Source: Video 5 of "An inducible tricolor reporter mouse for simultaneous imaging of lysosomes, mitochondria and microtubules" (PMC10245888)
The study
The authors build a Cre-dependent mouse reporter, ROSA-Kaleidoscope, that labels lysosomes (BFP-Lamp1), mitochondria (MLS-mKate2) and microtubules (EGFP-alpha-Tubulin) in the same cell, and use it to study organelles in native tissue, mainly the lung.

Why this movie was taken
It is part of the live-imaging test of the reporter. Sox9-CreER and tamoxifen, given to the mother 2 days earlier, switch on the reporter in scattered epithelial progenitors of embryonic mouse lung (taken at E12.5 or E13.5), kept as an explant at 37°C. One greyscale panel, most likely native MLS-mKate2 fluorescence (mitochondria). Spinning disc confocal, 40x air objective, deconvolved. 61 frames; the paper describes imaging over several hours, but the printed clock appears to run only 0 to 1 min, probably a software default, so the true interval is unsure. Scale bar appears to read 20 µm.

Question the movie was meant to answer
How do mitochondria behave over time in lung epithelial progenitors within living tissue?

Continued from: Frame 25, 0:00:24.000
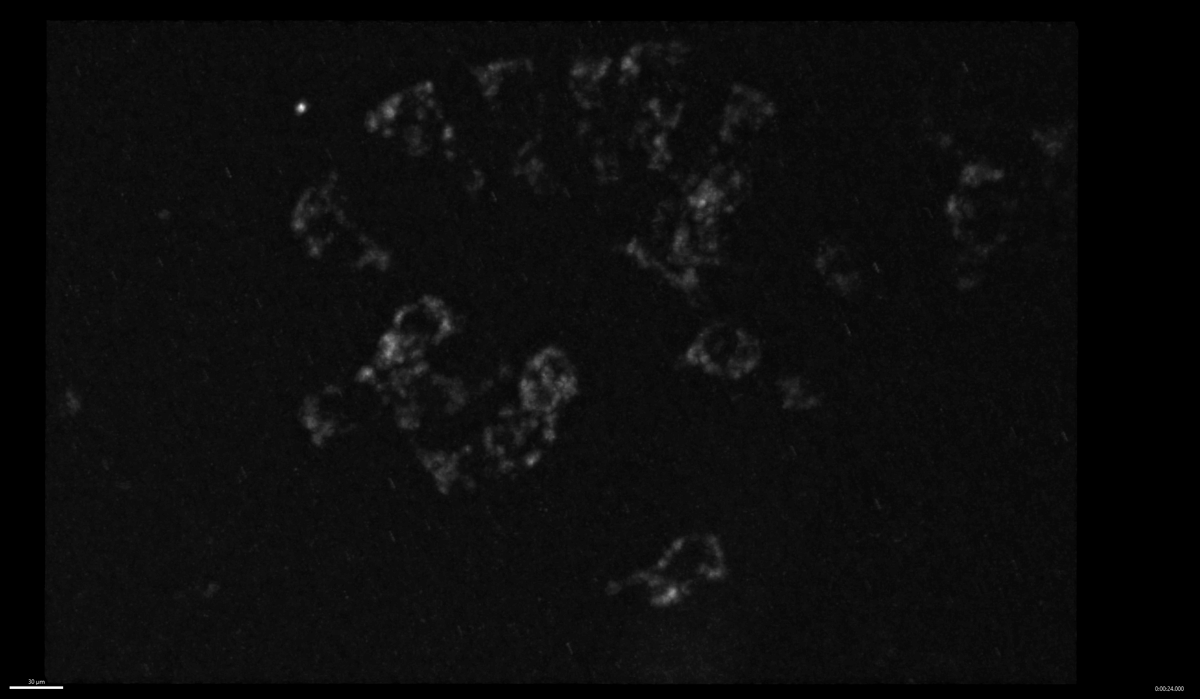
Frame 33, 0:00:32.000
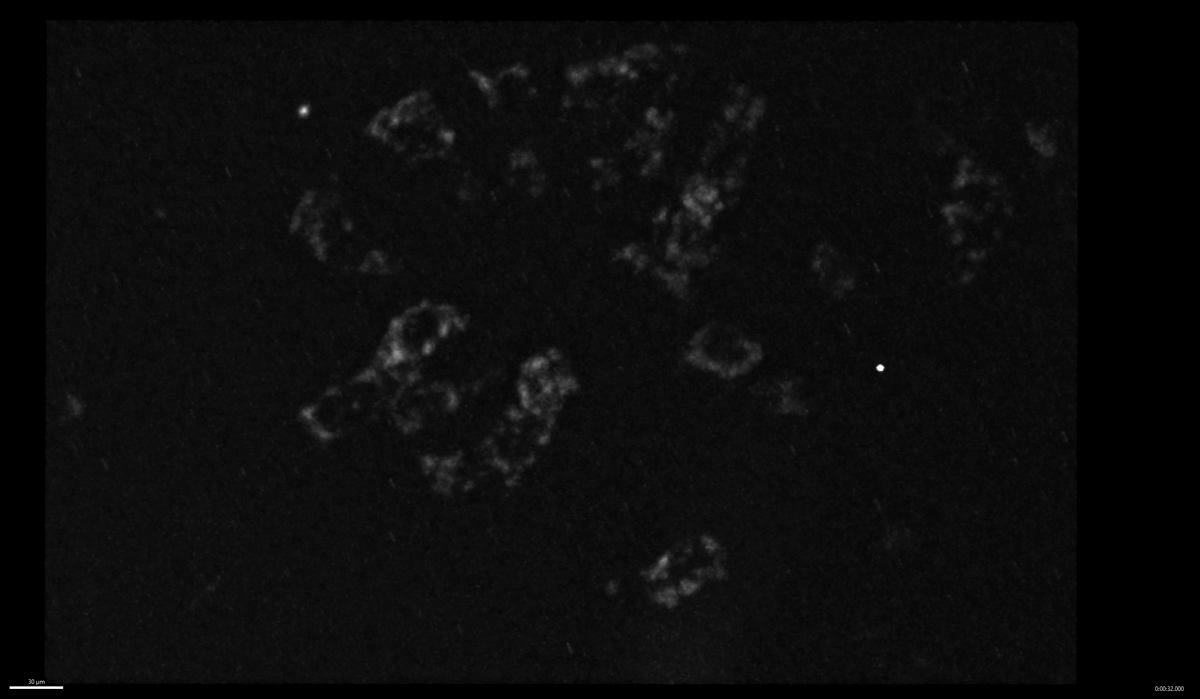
The progenitors are spreading mitochondria back out from one-sided masses into perinuclear rims. In the original ringed cell, the mass holds for several frames, then thins as clumps line both sides of a longer dark oval; the pole's share of the cell's signal falls from just over half to about 40%, still above its share of tubulin. The nucleus stays dark in tubulin throughout, so mitochondria moved along it rather than the nucleus leaving the plane. The isolated low cell loses the strand to its outlying clump early and redistributes its late-gathered mass around the nucleus; the clump remains, so the link may have thinned or left the plane.

Just below the original ringed cell, a faint network resolves into an arc around a dark oval. Tubulin has outlined this oval, and a process from the same cell toward the central space, since early in the movie, so mitochondria have come to line a nucleus that was already in view. In the dense cluster, the compact network stays rounded without forming sister groups, while the open ring below collapses into a band, reopens and breaks up again. The round cell's tubulin still shows no clear nuclear gap, so its state stays open. The cell across the central space again loses signal along its upper rim, so that rebuilding was also temporary.

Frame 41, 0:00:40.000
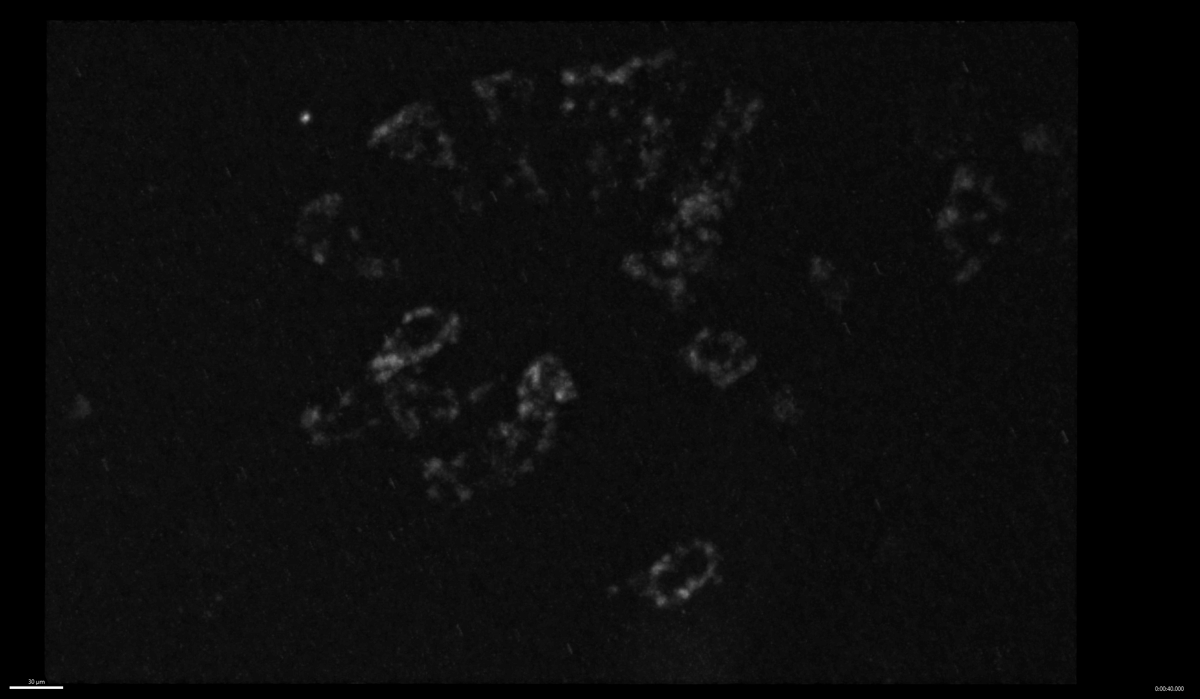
The progenitors are again settling their mitochondria into thin perinuclear rims, most clearly where the nucleus is best sectioned. The isolated low cell clears its dark centre midway and keeps a narrow, beaded ring to the end, with its outlying clump still in place. The original ringed cell holds a thin rim around a long dark oval throughout, then brightens late at the pole away from the central space. Mitochondria can therefore thicken at one pole without the rim collapsing; tubulin does not rise there in step, so denser microtubules alone do not account for it.

The cell across the space rebuilds its upper rim into a rounded ring, which then shrinks and fills with clumps. Its nucleus keeps the same dark contrast in tubulin, so the section has not moved off the nuclear middle; mitochondria have probably slid partly over or under the nucleus. In the dense cluster, the compact network briefly opens around a dark hollow before filling in again. Tubulin fills much of this round cell, including the hollow, so the opening is a gap between mitochondria and does not clearly mark a nucleus. The ring below it reappears, then breaks into clumps. These reversals favour regrouping, with some movement in depth, over lasting fission. No labelled cell is clearly dividing.

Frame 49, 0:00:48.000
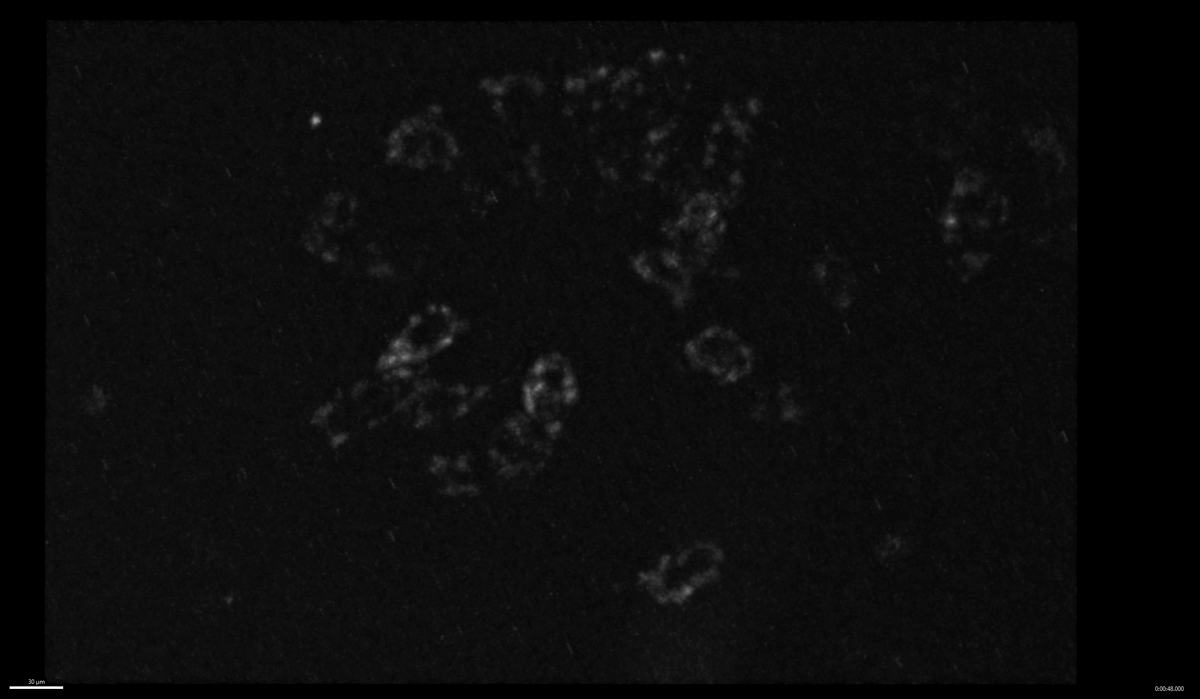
The progenitors are now arranging their mitochondria into clearer shells. The compact network of the dense cluster opens a small hollow that widens into a distinct oval by the end, lasting longer than its earlier opening. Tubulin inside this round cell is only modestly dimmer in the middle, unlike the clear gaps of neighbouring nuclei, so an interphase nucleus is possible but not shown. The cell across the central space clears its interior midway and keeps a beaded ring. The pointed outer part of the bent cell rounds its wedge of strands into a ring around the nucleus that tubulin outlines there, while its process toward the space, still visible in tubulin, carries almost no mitochondria. Mitochondria in these two cells are probably spreading over nuclear surfaces that were already in the plane.

The original ringed cell packs a bright mass at the pole away from the space, then loosens it while its rim persists, so this standing mass varies in compactness. The isolated low cell loses its separate outlying clump late, either drawn into the cell or out of plane. In the C-shaped cell, the process toward the space has dimmed well below its share of tubulin, as happened earlier in the bent cell. Strands at the upper border look more granular, but no labelled cell is clearly dividing.

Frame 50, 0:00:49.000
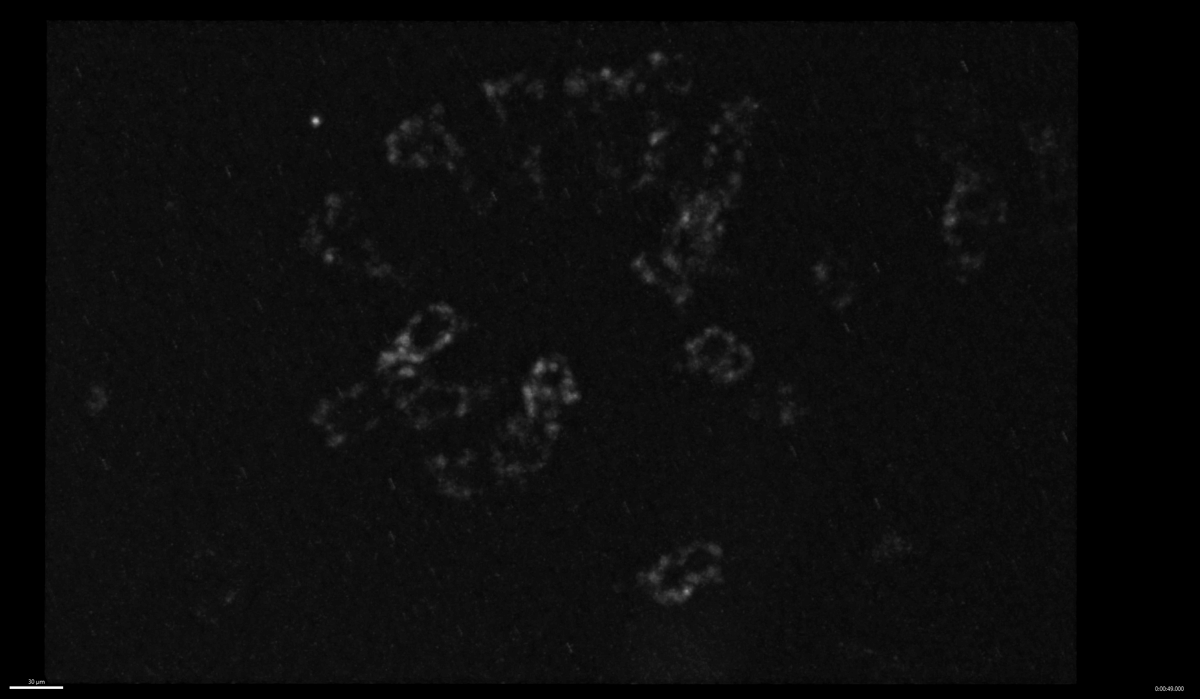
The progenitors keep their mitochondria in perinuclear shells, with only local regrouping over this single step. In the original ringed cell, separate beads along the rim now look more continuous, and the mass at the pole away from the central space stays thick while the dark oval stays clear. Massing there therefore need not displace the nucleus or empty the rim. Just below, scattered clumps once more outline a faint ring around the neighbouring nucleus. That nucleus is outlined by tubulin before and after this step, so the mitochondria have regrouped around it rather than the nucleus returning to the section.

Other shells loosen. The compact network of the dense cluster keeps its hollow, but mitochondria along its sides regroup into two arms as the lower rim weakens. The pointed part of the bent cell loses some of its newly rounded rim, so that rounding was not lasting. In the adjoining cells beyond the cell across the space, a small loop disperses into clumps; unfolding, fission or tilt could each explain this. These mixed changes fit transport, with some movement in depth. No labelled cell is clearly dividing.

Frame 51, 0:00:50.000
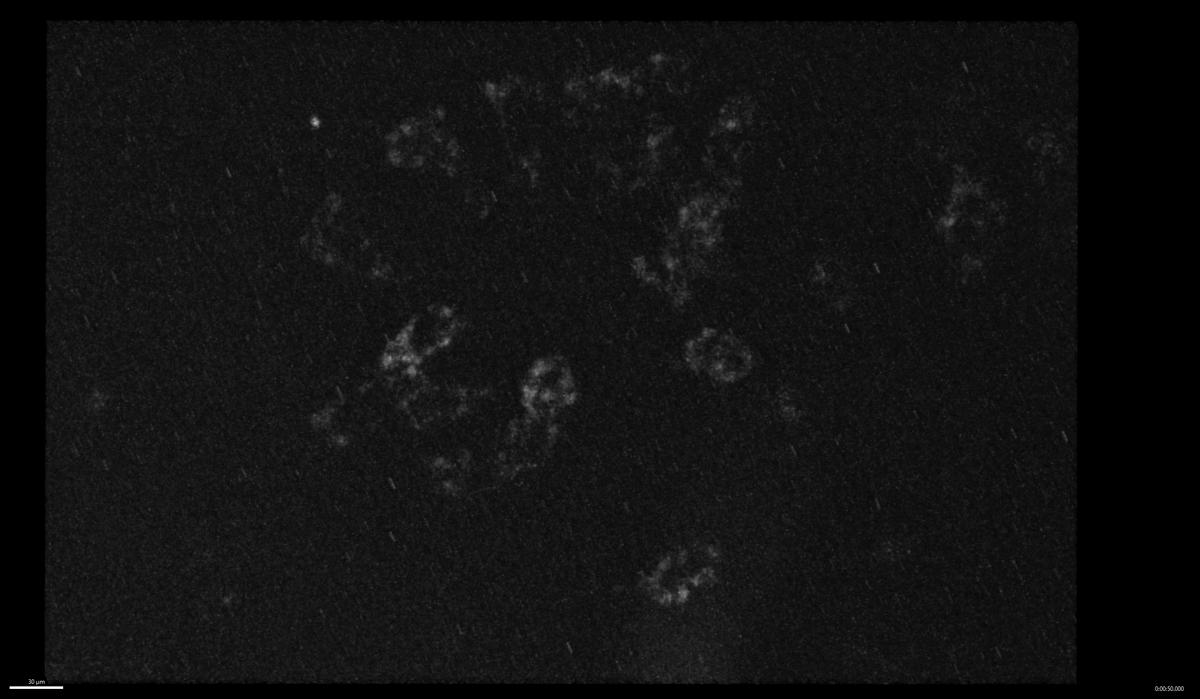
The progenitors show no clear biological change over this step; their mitochondria stay in the same places while nearly all the networks look fainter and less sharply beaded at once. Fine noise about doubles and the background rises in this channel only, whereas tubulin and lysosomes look normal at the same moment. A focus change would have blurred all three, so this is a fault in one channel, and the cells have not lost or fragmented their mitochondria together.

The strongest arrangements survive it. The original ringed cell keeps its mass at the pole away from the central space, and its dark oval can still be traced although the rim looks patchier. The compact network of the dense cluster keeps its hollow. The isolated low cell's ring appears more open along its upper side, and the faint ring below the original ringed cell dissolves into clumps, but this frame cannot separate such details from noise. No labelled cell is clearly dividing.

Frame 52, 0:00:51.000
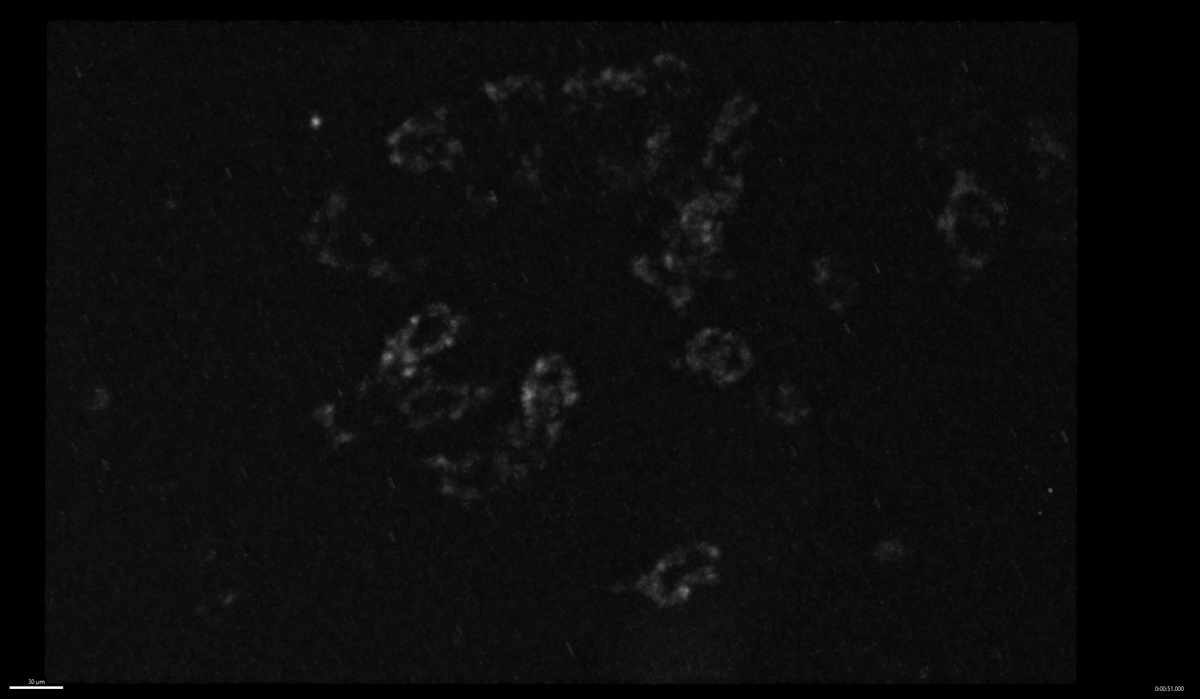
The progenitors still hold the perinuclear networks they had before the noisy frame. As contrast returns, beaded rims reappear in place, so the networks had not been lost or broken up together. The original ringed cell again shows a nearly continuous rim around a clear dark oval, with its mass still at the pole away from the central space. The neighbour just below again outlines a faint oval, so its scattered clumps last time were probably noise.

In the cell at the far side of the field, mitochondria surround a large dark centre with patches at its top, side and base, much as they did before the noisy frame, so this is not a new arrangement. Tubulin outlines the same centre from the start of the movie, which fits a nucleus that stays in the plane. Most mitochondria still lie on the flank where tubulin is also densest, as in the first frames. The isolated low cell keeps a narrow, elongated rim, and faint signal reappears beside it near its thin process, suggesting that the lost outlying clump had left the plane. No labelled cell is clearly dividing.

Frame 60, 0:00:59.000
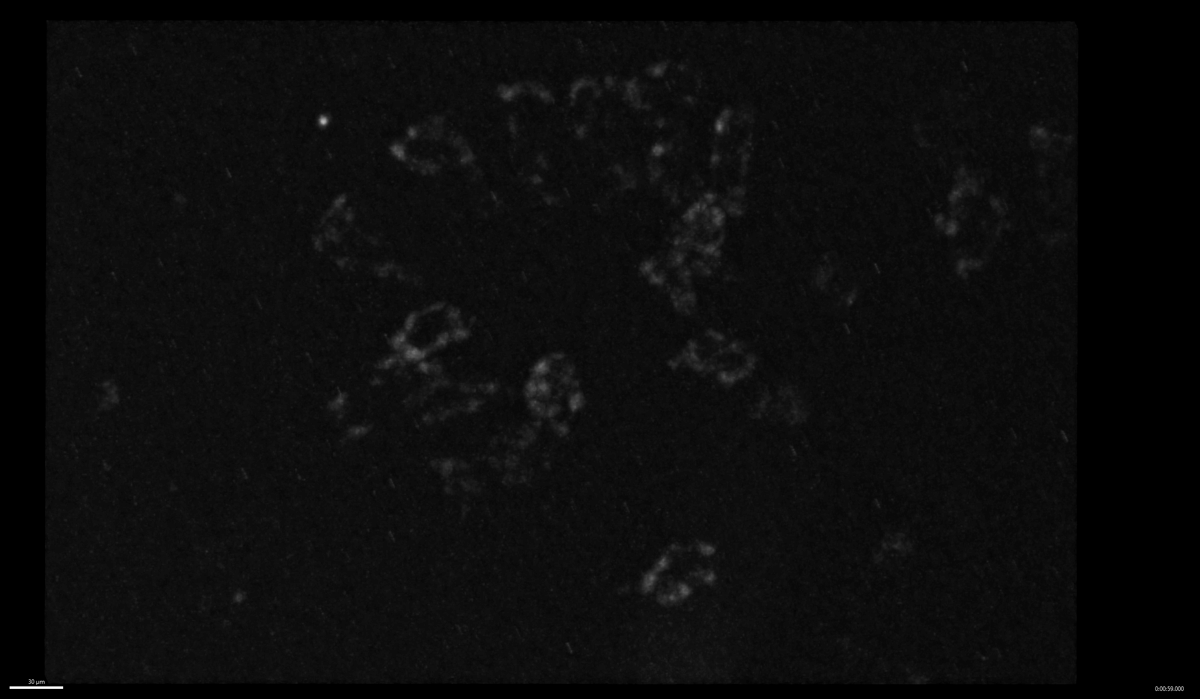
The progenitors again trade polar masses for thinner rims, with little net change in where their mitochondria lie. In the original ringed cell, mitochondria condense midway into a bright knot at the pole away from the central space, then disperse into a thin, nearly closed rim that still leaves about half of the signal at that pole. The nucleus stays in view in tubulin, so local loosening explains this better than the nucleus leaving the plane.

The cell across the space flattens gradually from a round ring into a narrower one drawn toward the space; its tubulin outline flattens too, so the cell itself is changing shape or tilting. In the tall cell above the large cluster on that side, mitochondria form two strands flanking a long dark centre. Tubulin shows a nucleus in this cell from the start, so mitochondria have come to line its flanks. The compact network fills its hollow with clumps and rounds up, so that opening too was temporary; without sister groups, this is not evidence of mitosis. The ring below the original ringed cell flattens into faint streaks, as tubulin around that nucleus also thins. No labelled cell is clearly dividing.

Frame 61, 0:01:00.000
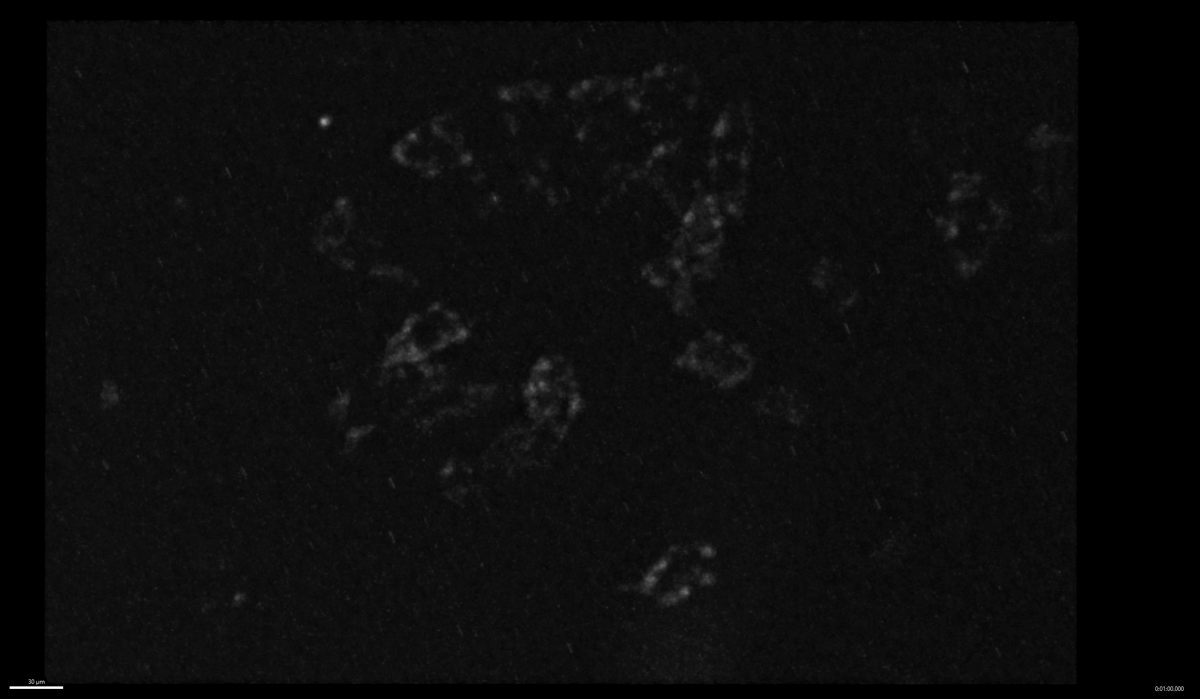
The progenitors end the movie with mitochondria regrouping around nuclei that stay in place, but with less of them in the parts facing the central space than at the start. In the original ringed cell, the thin rim persists around a clear dark oval while mitochondria draw into a tapered mass at the pole away from the central space. The pole's share of signal has not risen over this step, so the mass has changed shape rather than filled again.

The cell across the space loses its pointed mitochondrial extension, and faint signal partly fills its centre. Its tubulin outline stays flattened, so the cell has kept its new shape while mitochondria moved within it. In the C-shaped cell, mitochondria enclose a small gap in the outer cytoplasm, beside the larger oval that tubulin marks as the nucleus. The rim opens in the pointed part of the bent cell, whose process is still present in tubulin but nearly free of mitochondria. The tall cell on the far side keeps its two flanking strands along its nucleus.

No labelled cell visibly divided in the frames followed. Mitochondria were rearranged within a stable layout and thinned out toward the space, but one plane and an uncertain interval leave transport speeds and true fission or fusion unresolved.

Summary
Embryonic lung progenitors hold most of their mitochondria around the nucleus and rearrange them within nearly fixed cell positions. The tubulin and LAMP1 reporters, recorded from the same field, show which cell each network belongs to and that most nuclei stay in the plane. At 0:00, strands ran through the processes facing the central space, with clusters at their ends. These parts then lost mitochondria: in the bent cell at the upper border, the process went from about the same mitochondrial signal as the cell body, relative to tubulin, to 0.6 by 0:05 and a quarter by 0:17, although tubulin still filled it. The tall neighbour lost its end cluster's excess by about 0:11, and the C-shaped cell followed by 0:48. Meanwhile perinuclear rims opened and closed, and the original ringed cell kept a mass at the pole away from the space that only varied in compactness.

Signal fell to about a fifth overall. Tubulin fell as far, so this is mainly bleaching. The frame at 0:50 is noisy in the mitochondrial channel alone. No labelled cell visibly divided.

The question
The movie answers partly. Mitochondria in these progenitors are mostly perinuclear and regroup continually, and in at least three cells they thin out toward the central space. Nuclei outlined by tubulin at 0:00 gain, lose and regain mitochondrial rims, as at 0:08, 0:24 and 0:48, so these rings mostly report mitochondria moving around nuclei rather than nuclei moving through the plane. Opposite changes in neighbouring cells, as at 0:11 to 0:17, also argue against a uniform focus shift. Individual mitochondria cannot be followed, so fission, fusion and transport along microtubules remain unproven, and mitochondria may still shift in depth within a cell. The clock is unreliable and the bar seems to read 30 µm, so I give no speeds or sizes. Without a lumen marker the apical–basal reading stays tentative, although several cells taper toward the space.

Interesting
First, processes facing the central space lose mitochondria while keeping tubulin, mainly before 0:17 in the bent cell. Mitochondria may be withdrawing toward the nucleus, perhaps in response to light or explant stress, or as part of normal cell shape change. I am fairly sure of the loss, unsure of the cause. Comparing low and high light doses in volumes, with a mitochondrial potential dye, would separate these.

Second, the original ringed cell keeps about 40 to 65% of its mitochondrial signal at the pole away from the space, against 30 to 43% of its tubulin, and a large LAMP1-positive lysosome sits there for most of the movie. This could be a docking site shared by both organelles. In other columnar epithelia, microtubule minus ends are anchored apically (PMC5356440), so an organizing centre at this end would be unexpected if the space is lumen. I am fairly sure of the mass, unsure of its cause. A centrosome marker and brief nocodazole would test it.

Third, in the adjoining lower cell a bright mitochondrial clump coincides with a large lysosome as both shift toward that pole (from about 0:02). It may be co-transport or mitochondrial protein inside the lysosome; my confidence in either is low. Higher resolution with a mitophagy reporter would tell.

Fourth, no labelled cell visibly divides, although these progenitors normally proliferate. One cell beside the space rounds up around 0:20 to 0:32 and fills with tubulin without a clear nuclear gap, but forms no sister groups. The recording may be short or the plane may miss its nucleus. True timestamps and a chromatin marker would settle it.

